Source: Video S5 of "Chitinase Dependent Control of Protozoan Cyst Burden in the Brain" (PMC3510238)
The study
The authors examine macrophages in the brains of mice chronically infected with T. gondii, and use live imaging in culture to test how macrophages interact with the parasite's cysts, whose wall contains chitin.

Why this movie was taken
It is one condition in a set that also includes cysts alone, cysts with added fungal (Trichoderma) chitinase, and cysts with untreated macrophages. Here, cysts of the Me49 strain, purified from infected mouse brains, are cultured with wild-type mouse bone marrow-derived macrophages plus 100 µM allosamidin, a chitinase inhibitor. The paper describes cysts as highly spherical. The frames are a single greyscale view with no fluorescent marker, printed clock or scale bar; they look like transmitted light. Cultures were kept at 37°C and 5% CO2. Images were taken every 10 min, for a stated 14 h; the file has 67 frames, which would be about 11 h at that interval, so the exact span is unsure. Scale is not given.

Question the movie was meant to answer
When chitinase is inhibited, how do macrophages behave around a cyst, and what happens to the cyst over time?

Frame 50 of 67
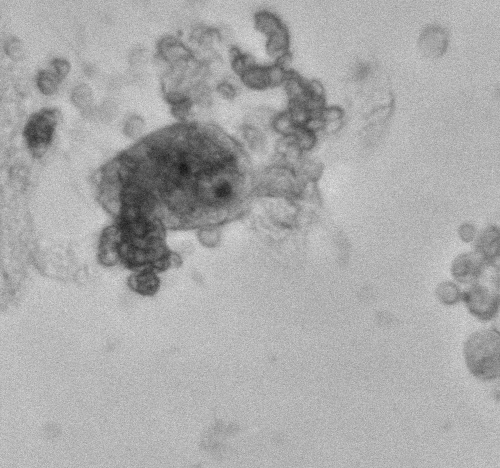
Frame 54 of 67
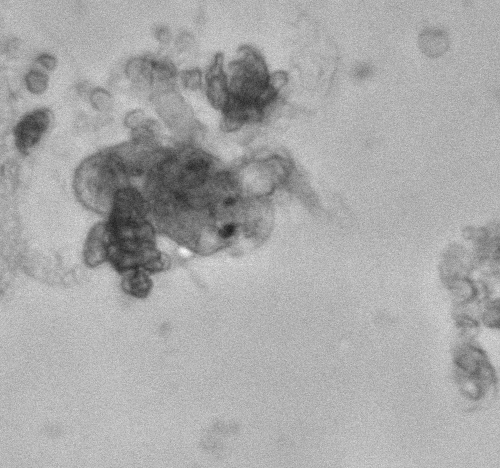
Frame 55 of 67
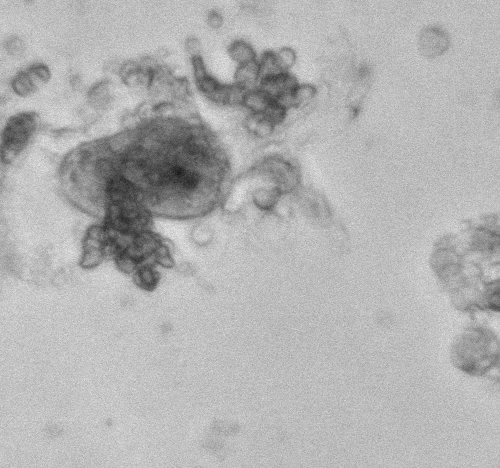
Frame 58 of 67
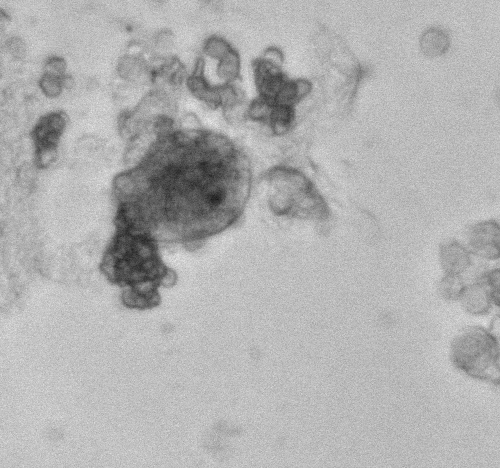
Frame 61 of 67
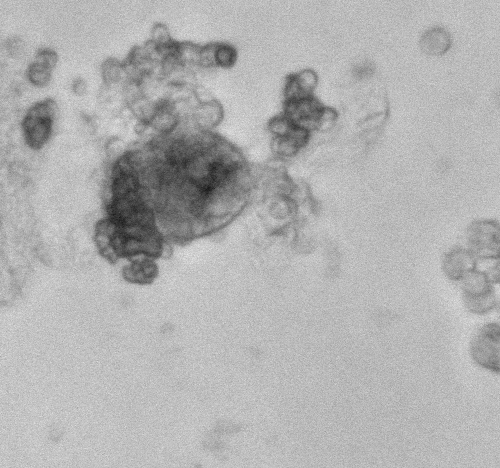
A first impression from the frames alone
Several macrophages and the cyst change shape together for about one interval, then partly return. Frames: at frame 54 the cyst becomes lobed, the ruffled cell extends a curved arm, the pale cell forms a straight column, and the separate upper clump compacts and jumps toward the cyst. By frames 55-57 the cyst is smooth again and the clump has moved most of the way back. Distant fixed bodies keep their place, so this is not a stage shift. The notes treat frame 54 mainly as a cyst event, but involvement of a clump not visibly joined to the cyst suggests a wider contraction or a shared disturbance. Inference: a coordinated actomyosin pulse among mechanically linked cells, or a temperature, medium or handling disturbance. A background brightness step at frames 54-55 leaves a refocus or time gap possible.

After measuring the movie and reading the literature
Briefly lobed cyst amid restless macrophages
In one frame of one film a Toxoplasma cyst besieged by macrophages is lobed and in the next it is smooth again, but the film cannot show that the cells around it contracted together, because its clock is uneven, a merging cell chain accounts for most of the clump's jump, and a cell far away also looked different in that frame.

What cannot be tested comes first: there are no acquisition times, focus log, finer images or force readout, so the cause of the change at frame 54 is untested.

What is seen is one lobed frame in one cyst. In a fixed box the cyst matches its neighbours least at 54 (r 0.80 and 0.81, other steps 0.85-0.98; the second value hit the search limit), while 53 and 55 match at 0.89. A moving box ranks 54 second to frame 39, where the outline looks ordinary. Debris stays within 1 px, focus is unchanged and frame 54 fits its place, so drift, defocus and a misplaced frame are excluded.

The coordinated pulse is not supported. Two dark bodies above the cyst at 53 (3549 and 2894 px) become one at 54 (5322 px), so the clump's compaction and jump are mostly a merger or overlap with a chain it meets repeatedly. The pooled step, 32 px, is the largest late in the film, but six others exceed 20 px. Flank cell and clump each rank third of 23 for brief change.

Some measurements favour something wider. Right-cluster flow peaks at 54-55, and a right-edge cell over 200 px away looks elongated at 54 only. This cell is weak evidence: it is cut by the edge, its index is about 1 SD above the median, its solidity is as low at 45 and 57, and its area does not return. A shared disturbance or a longer gap therefore stays open at about 20%.

Timing is unsafe. Fig. 4D panels, matched by eye, give about 12.2, 10.8 and 15.3 min per frame in successive stretches. At the stated 10 min about nine images are missing between frames 49 and 67, at unknown places, so 'one interval' cannot be trusted. The brightness step comes at 55; similar steps occur in three sister movies.

The plainest account, about 65%, is local pulling on a deformable cyst, which the paper reports with and without allosamidin. By eye, the cyst is drawn toward a cell at frame 10 and rounder at 11, though the index does not flag frame 10. S4 shows one similar recovery without inhibitor. The macrophage-free cyst is round in 16 of 16 sampled frames.

Beyond the paper, only recovery from strong lobing remains: one cyst, one frame, overlap not excluded.

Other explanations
1. Shared disturbance of the well or a longer gap around 54, about 20%. For: right-cluster flow peaks at 54-55, far cell looks different at 54, isolated cell's match dips, images probably missing, brightness step at 55. Against: debris stays within 1 px; the step comes one frame late and similar steps are common; the far cell is an edge-cut, 1-SD case. No metadata to test it.
2. Thin macrophage over or under the cyst imitating lobes, about 8%. For: unmarked transmitted light, a cell over the left side from about frame 45. Against: dark internal spots also shift. Can coexist with the main reading.
3. Coordinated actomyosin pulse through linked cells, about 5%. For: cyst, flank cell, pale cell and clump differ at 54. Against: far cell has no visible link; clump change is mostly a merger; flank cell ranks 3 of 23 and clump 3 of 23; no myosin or force readout.
4. Stage shift, defocus or misplaced frame, under 2%.

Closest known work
Nearest, opened in passages and Fig. 4: PMC3510238, the source; same movie, reports macrophages clustering on and pulling the cyst wall with and without allosamidin. Left over: the outline's recovery after strong lobing, in one frame of one cyst. PMC4675895 (opened, passages): fused giant macrophages take up very large beads and destroy large targets using ruffles; no cyst, no brief lobing, no synchrony. Abstracts only, not opened: PMC7043108 and PMC4445457 (actomyosin pulses in joined embryonic tissue), PMC12998087 (macrophages bend flexible fibres). Searches: checks.

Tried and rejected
Whole-image phase correlation for drift follows moving cells, so replaced by fixed-body matching. Thresholded cyst area and solidity merged with attached cells, not used. Moving cyst box lost the cyst after about 63. Clump-region mean flow (40 px at 54, 7-20 in other steps) is a clear peak in favour of an unusual step, but unreliable as a speed because bodies merge. Left-edge and far-left boxes gave very low indices at 54 (-0.464, -0.364): a poor 53->55 match, traceable at least partly to bodies shifting 12-15 px at 55, so not evidence of a one-frame change. Brightness steps could not be aligned between movies as a common clock.

